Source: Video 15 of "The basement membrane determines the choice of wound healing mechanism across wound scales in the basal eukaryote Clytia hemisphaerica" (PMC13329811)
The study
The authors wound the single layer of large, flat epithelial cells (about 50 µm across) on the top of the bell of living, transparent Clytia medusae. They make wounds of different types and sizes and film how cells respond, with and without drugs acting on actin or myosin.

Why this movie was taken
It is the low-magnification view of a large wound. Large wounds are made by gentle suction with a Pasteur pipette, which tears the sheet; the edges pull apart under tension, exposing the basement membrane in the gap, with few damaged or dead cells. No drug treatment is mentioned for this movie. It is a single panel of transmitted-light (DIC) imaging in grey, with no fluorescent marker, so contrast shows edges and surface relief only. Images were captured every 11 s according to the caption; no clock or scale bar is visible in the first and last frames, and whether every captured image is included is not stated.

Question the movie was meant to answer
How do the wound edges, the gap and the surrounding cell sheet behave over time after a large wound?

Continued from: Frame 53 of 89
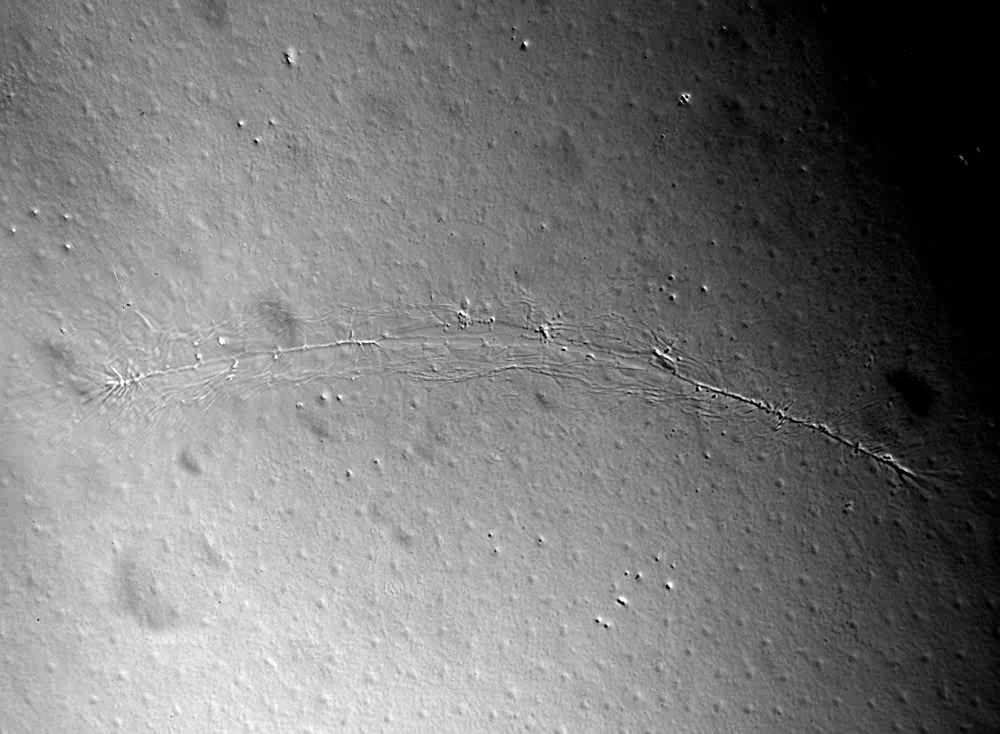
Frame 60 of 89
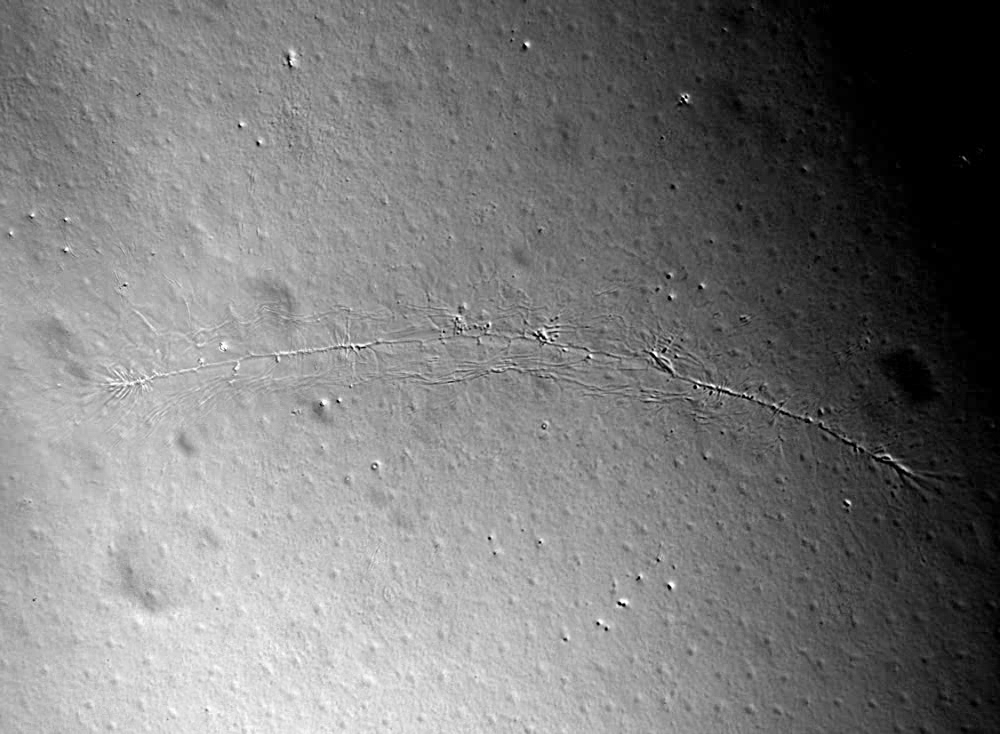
The wound now appears fully closed: the facing cell fronts have met along the middle slit, joining the blunt-end and tapered seams into one continuous line (a little over a minute, if no captures are skipped). Very small openings beside the large knot could be missed at this magnification.

Landmarks close to the seam no longer converge, and distant ones on opposite sides separate slightly. The last basement membrane was therefore covered by local front spreading, probably lamellipodia, not by further sheet movement. Older knots and creases still flank the middle seam, supporting the view that cell fronts extended beyond the bunched margins and met.

The new seam then gathers: fine pleats sprout across it where the fronts first touched and next to the large knot, while the pleats farther toward the tapered end fade. In earlier *Clytia* work, long wounds zippered, contracted and relaxed in a wave along their length, and the contraction needed myosin II [PMC5735930]; the same is probable here. The seam does not reopen, so the fronts hold together or to the matrix; DIC cannot show whether junctions have formed.

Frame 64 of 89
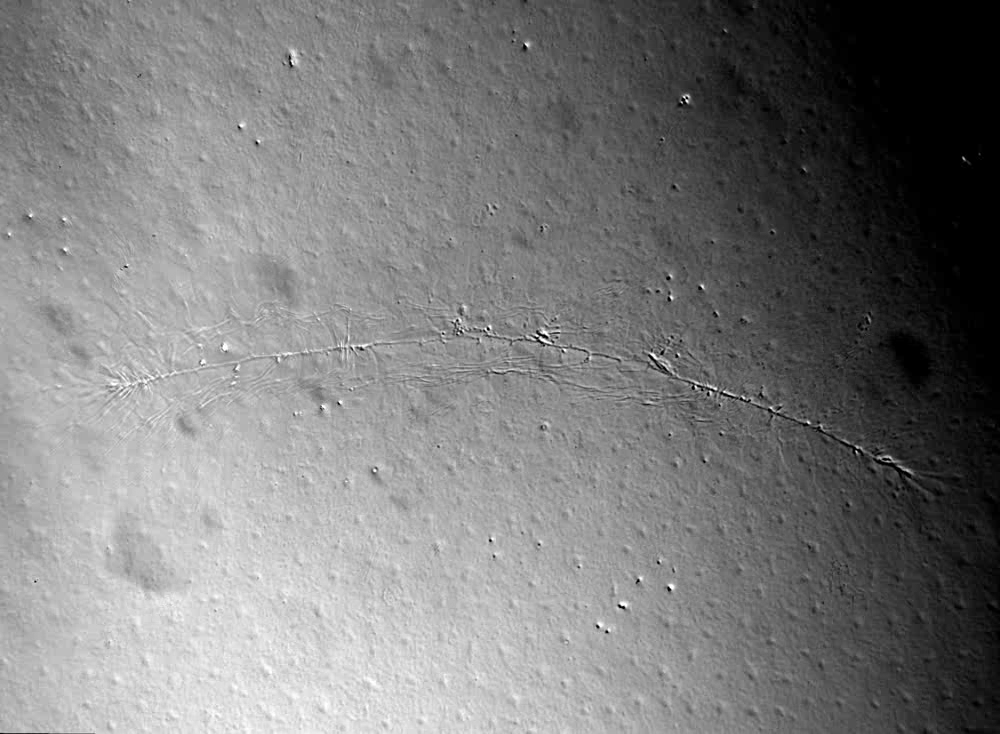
The new seam is still gathered while the sheet around it starts to ease back (about 45 s, if no captures are skipped). Pleats crossing the blunt-half seam, where the fronts first touched, are now longer and sharper, as if the joined edges were being pulled tight along the line. Along the tapered seam the pleats have largely faded, so gathering and relaxation do not happen everywhere at once. This fits a contraction that follows zippering along the seam, though no label reports it.

The joined fronts stay in one continuous line from end to end with the same knots along it and no reopened slit. Sheet landmarks on one flank shift slightly outward, more than those on the opposite side move with them, so opposite sides separate a little, as in the previous interval. Inward sheet movement has stopped and is slowly reversing. Tension in the stretched sheet, or slight bell bending, could draw cells back.

Around the blunt corner, one bold fold softens while finer creases spread more widely, consistent with gathered surface being redistributed, although focus may contribute. The creases flanking the middle seam persist, so any relaxation is incomplete.

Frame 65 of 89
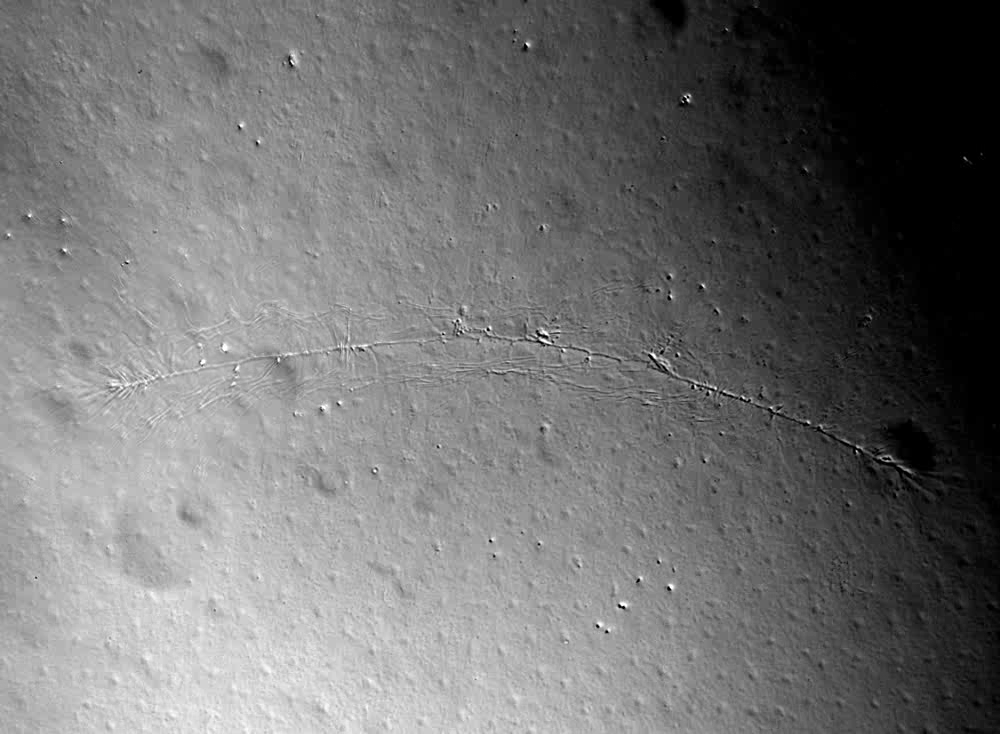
The repaired epithelium shows no resolvable change over this single step (about 11 s if no captures are skipped). The joined cell fronts still form one unbroken line, with the same knots along it and no slit reopening, so the seam continues to bear whatever tension remains in the sheet.

Landmarks on both sides stay in place relative to the seam. The slight outward shift suspected earlier therefore gains no support here, though such slow relaxation would be too small to detect in one step.

The creases still fan from the blunt corner and flank the middle seam in the same pattern. A few folds beside the blunt half look a little clearer, but focus could explain that. The gathered cells have thus not visibly flattened, and if they are redistributing their surface, they do so much more slowly than the fronts closed the gap. The dark patches that moved are the optical blurs jumping again, including the one now against the tapered end.

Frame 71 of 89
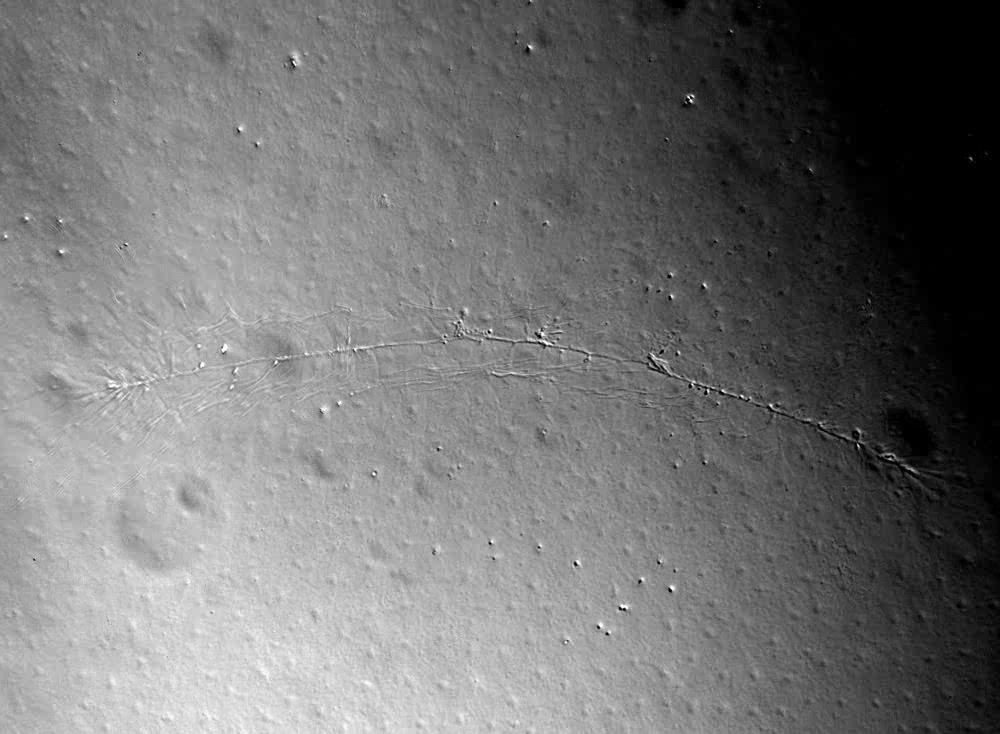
The closed sheet is relaxing along the seam while strain still runs outward from the blunt corner (about a minute, if no captures are skipped). The pleats that crossed the blunt-half seam shorten and fade and the seam looks finer, so the gathered edges are probably loosening. Folds flanking the middle become fewer and more distinct. Fine diagonal creases reach farther into the sheet beyond the blunt corner, so gathered surface there seems to be redistributed, not simply flattened. Focus may explain part of the fading, but hardly opposite changes in neighbouring regions.

The sheet on both flanks lengthens along the wound by a little under 1%, while landmarks across the seam separate only minutely. The easing is thus mainly lengthwise here, as expected if cells drawn together along the seam are spreading again, although slight bell bending could contribute.

The seam itself stays unbroken, so the joined fronts hold as the sheet eases. This favours firm attachment, but cannot reveal whether it comes from new junctions or grip on the matrix.

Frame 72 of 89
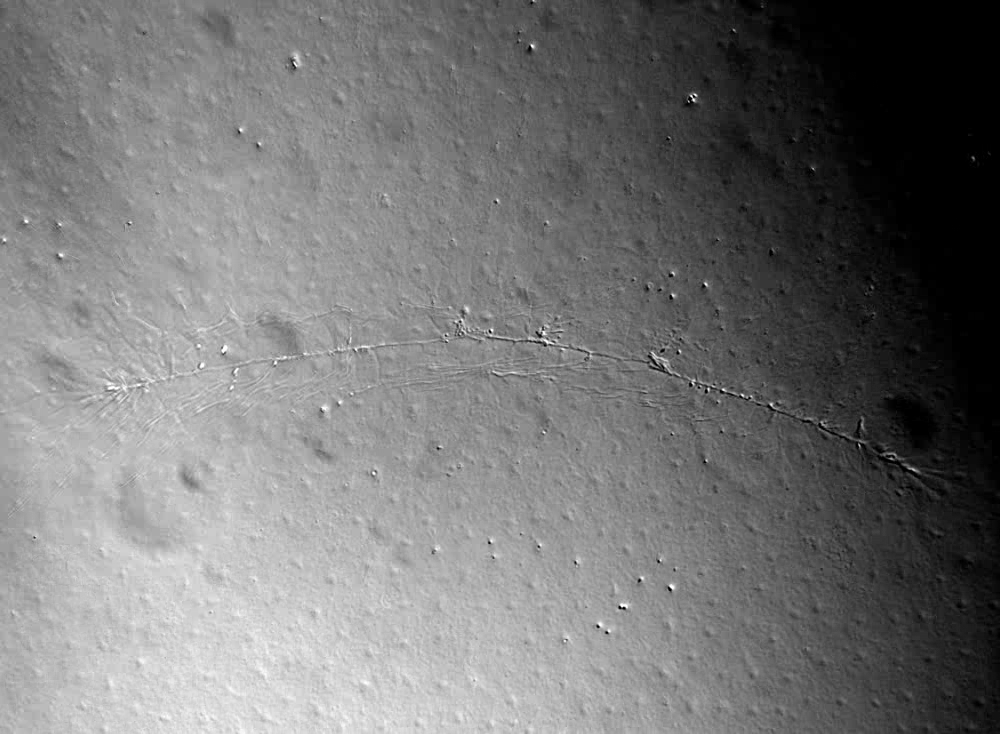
The repaired epithelium is holding its shape, with no clear change in closure over this single step (about 11 s, if no captures are skipped). The cell fronts stay joined in one continuous seam with the same knots along it, and landmarks on opposite sides neither separate further nor draw together.

The main movement lies along the wound: sheet landmarks near the two ends move slightly apart on both flanks, by a fraction of a percent of their spacing. Its direction matches the earlier lengthwise easing, but it comes in one step, together with a jump of the optical blurs, so slight bell bending or image realignment is the more likely cause.

The diagonal creases beyond the blunt corner and the folds flanking the seam persist, so cells there have not visibly flattened. A short fold near the tapered end stands out more, perhaps gathered surface lifting or passing debris, but one frame cannot separate these from focus.

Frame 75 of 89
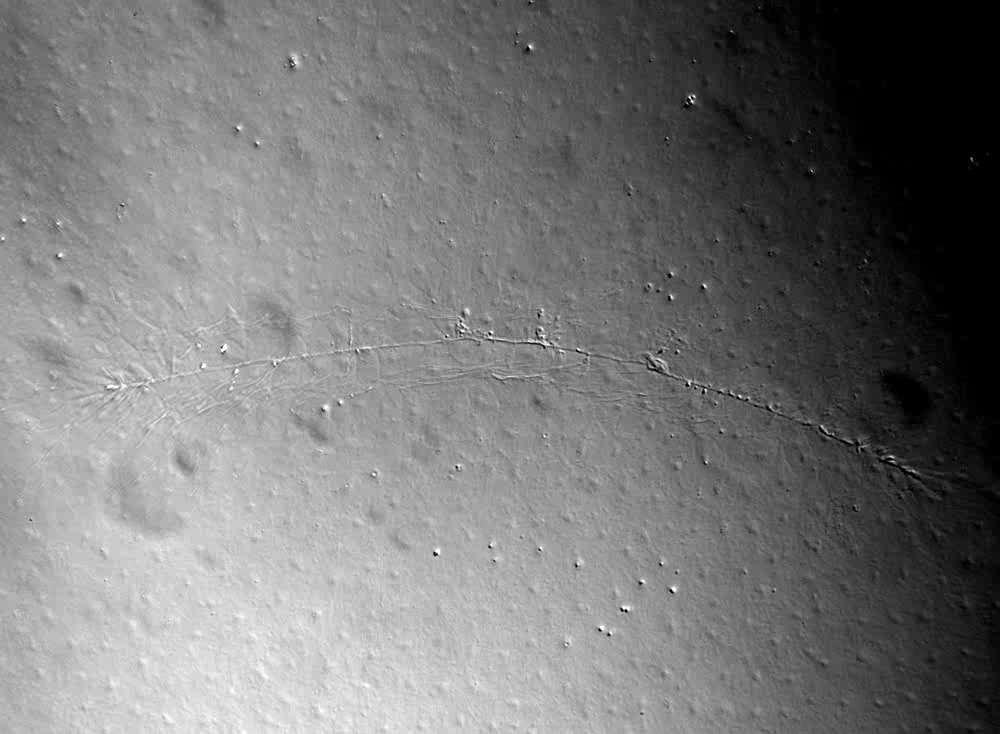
The repaired epithelium continues to smooth out near the seam (about 33 s, if no captures are skipped). The pleats that crossed the blunt-half seam are nearly gone, folds flanking the middle and blunt half merge into fewer, branching lines, and the fine diagonal creases farthest beyond the blunt corner fade. The gathered edges are probably relaxing and the bunched cells taking up their excess surface, although a focus change could account for some of the fading.

At a knot beside the middle seam, small radiating creases shrink and granules now stand in a short row pointing away from the seam. This could be a gathered patch unfolding, or loose granules being carried off the knot. The short fold near the tapered end also collapses, so its prominence in the previous frame was brief and does not show sustained lifting.

Distant landmarks on opposite sides separate slightly again, so the wider sheet eases back a little as its folds smooth. The seam stays continuous, which shows that the joined fronts hold while folds beside them rearrange.

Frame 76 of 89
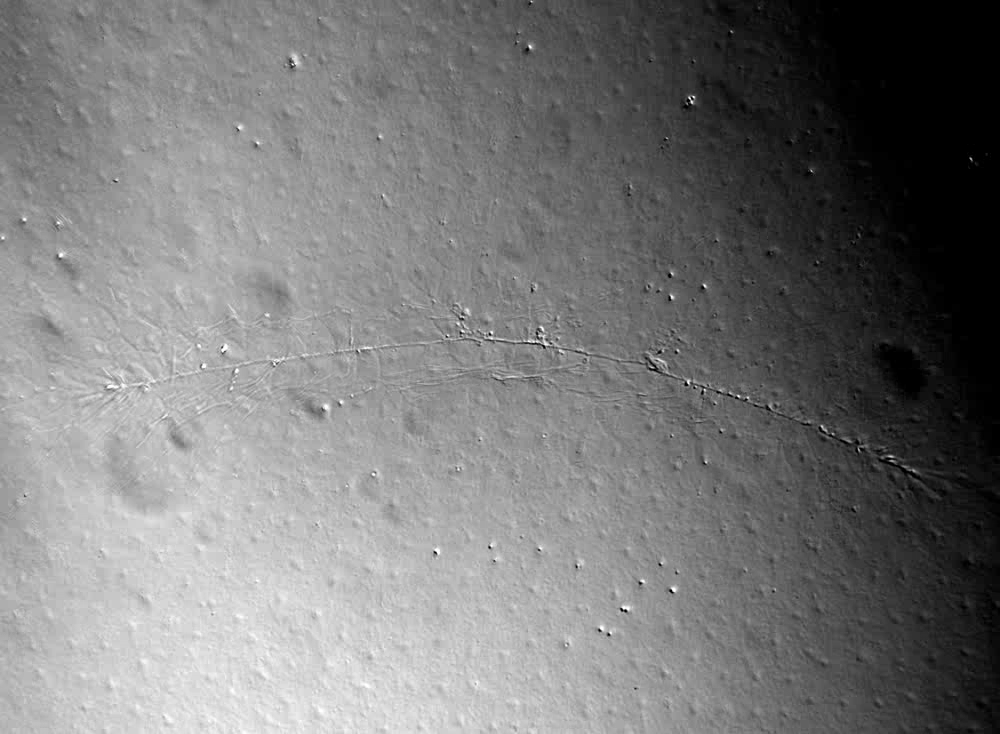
The repaired epithelium holds its shape, with no resolvable change in closure over this single step (about 11 s if no captures are skipped). The joined cell fronts still form one unbroken seam with the same knots along it. Sheet landmarks on both flanks stay in place, so the wider sheet is neither drawing in nor easing back measurably. The creases fanning from the blunt corner and the branching folds beside the blunt half keep their pattern, so much of the gathered surface has yet to flatten.

The short row of granules at the knot beside the middle seam has already lost its outer member, too fast for unfolding tissue, so those granules are probably loose material leaving the surface. At a second knot on the same flank, a small body now leans outward away from the seam. Slow smoothing along the seam may still be under way, but it rests on the longer intervals, not on these knots. The moving dark patches are again optical blurs.

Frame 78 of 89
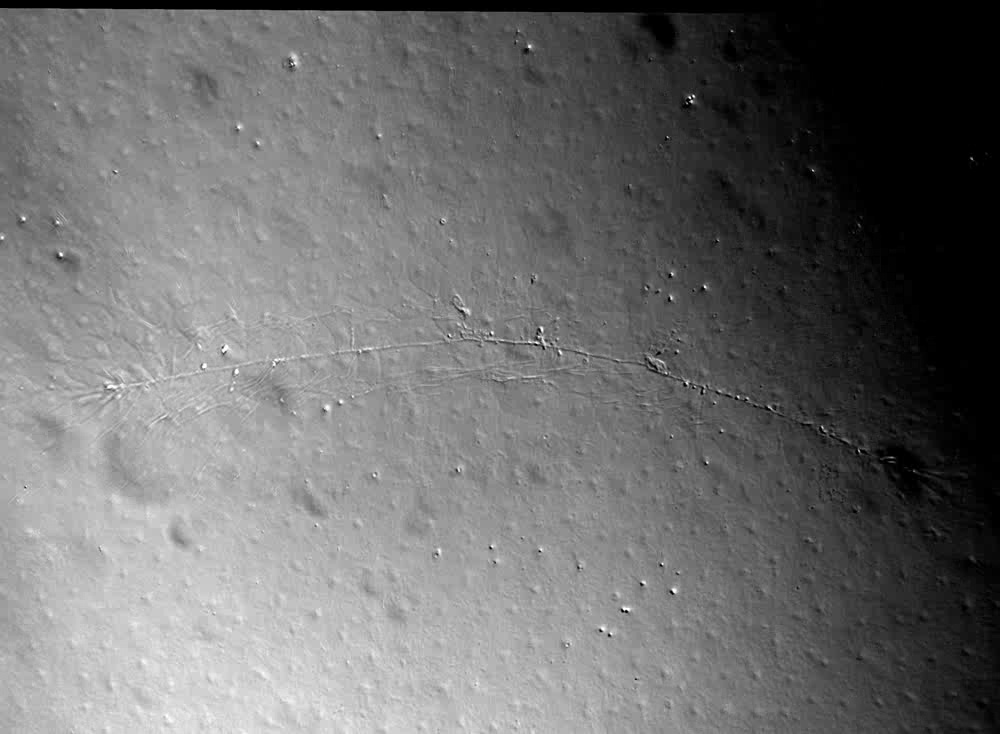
The repaired epithelium stays closed while the whole animal shifts in the field of view (about 22 s, if no captures are skipped). The optical blurs jump a long way together relative to the tissue in the last step, which suggests that the medusa or stage moved and the image was realigned. Sheet landmarks on both sides keep almost the same spacing, so the movement left no lasting stretch across the repair. The joined fronts still form one unbroken seam with its knots in the same order, although a blur now hides part of the tapered end.

A looped, elongated body now stands out from one knot beside the middle seam and extends away from it, while the nearby granules and nuclei stay put. It is probably a scrap of damaged cell or debris coming off the repair, not the margin itself unfolding.

Much gathered surface remains: creases still fan from the blunt corner and folds flank the seam, so local smoothing is unfinished.

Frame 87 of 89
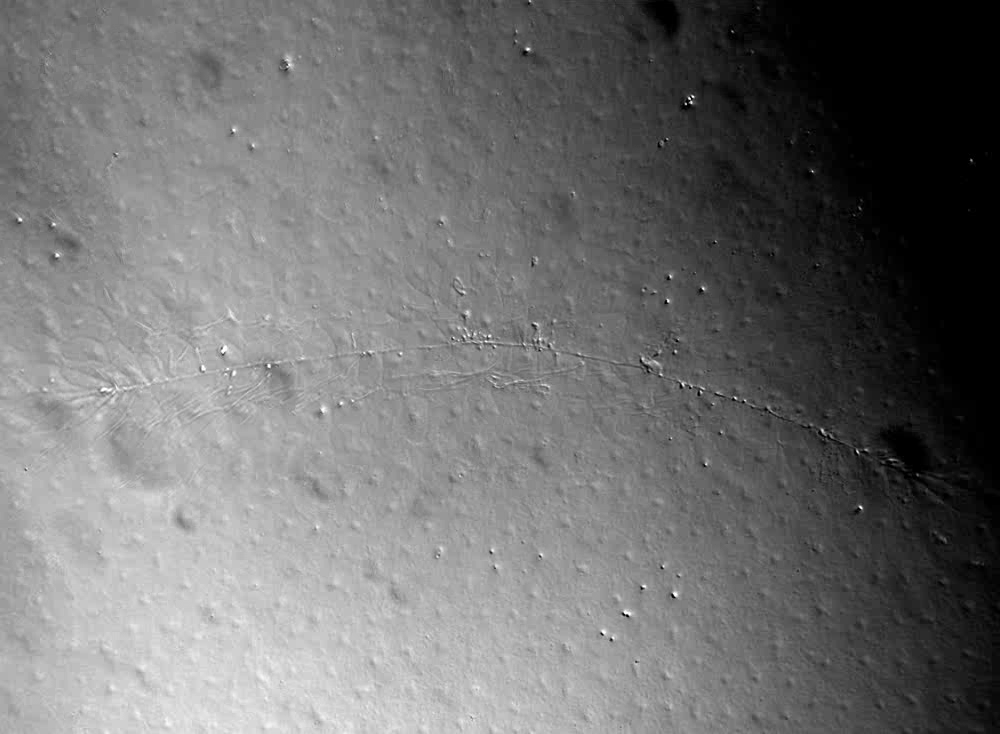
The repaired epithelium stays closed while loose material leaves the middle seam (about a minute and a half, if no captures are skipped). The looped body beside one knot separates and glides steadily outward over the sheet, while a nuclear bump and granules next to it hardly move. It is therefore probably debris being carried off, not tissue unfolding. A smaller granule at the neighbouring knot also creeps outward, which could be debris or local relaxation.

The sheet itself eases slightly: landmarks across the seam separate by a very small amount and those along the wound spread a little. Folds on the opposite flank thin to a few looped lines, suggesting flattening. Relaxation is uneven. At the blunt corner, creases still fan out and curved folds spread over the nearby cells, whereas most of the tapered seam is now a fine smooth line with creases left only at its tip.

The seam remains unbroken as the nearby surface rearranges, consistent with firm attachment, though junctions remain unproven.

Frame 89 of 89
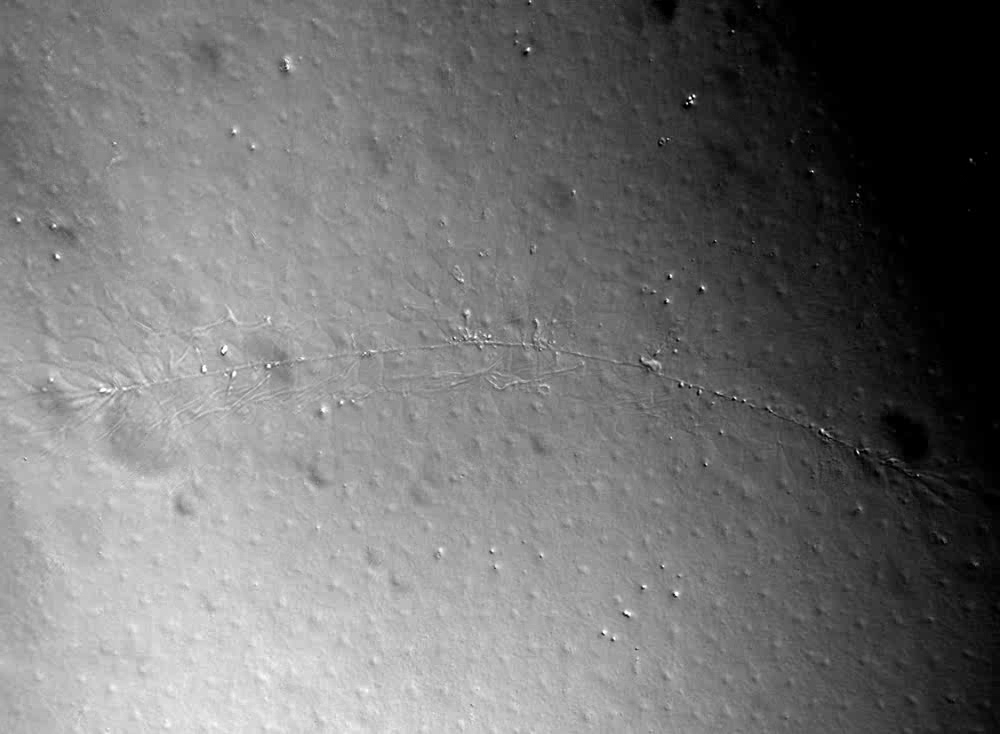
The repaired epithelium ends the movie closed, with one continuous seam and little overall movement (about 22 s, if no captures are skipped). Sheet landmarks on both flanks keep their spacing, so the wider sheet neither recoils nor draws in further.

The looped body moves farther from the middle seam and the granule at the neighbouring knot shifts outward too, most of it in the last step, while the knots beside the seam and landmarks farther out stay put. Such abrupt movement over still tissue fits loose debris better than unfolding of the margin. Folds beside the blunt half look fewer and bolder, probably as gathered surface rearranges, though focus may contribute. Creases still fan from the blunt corner and the tapered tip, so relaxation remains incomplete.

Across the movie, the sheet first followed its advancing margins while the corners zipped; thin fronts, probably lamellipodia, then covered the remaining basement membrane and met. The seam was pleated for a minute or two as it formed, earliest at the tapered end, and then smoothed while the sheet eased back slightly. That order matches the crawling, zippering with contraction, and relaxation described in *Clytia* [PMC5735930], but junctions and actomyosin cannot be seen here without labels or drug treatments.

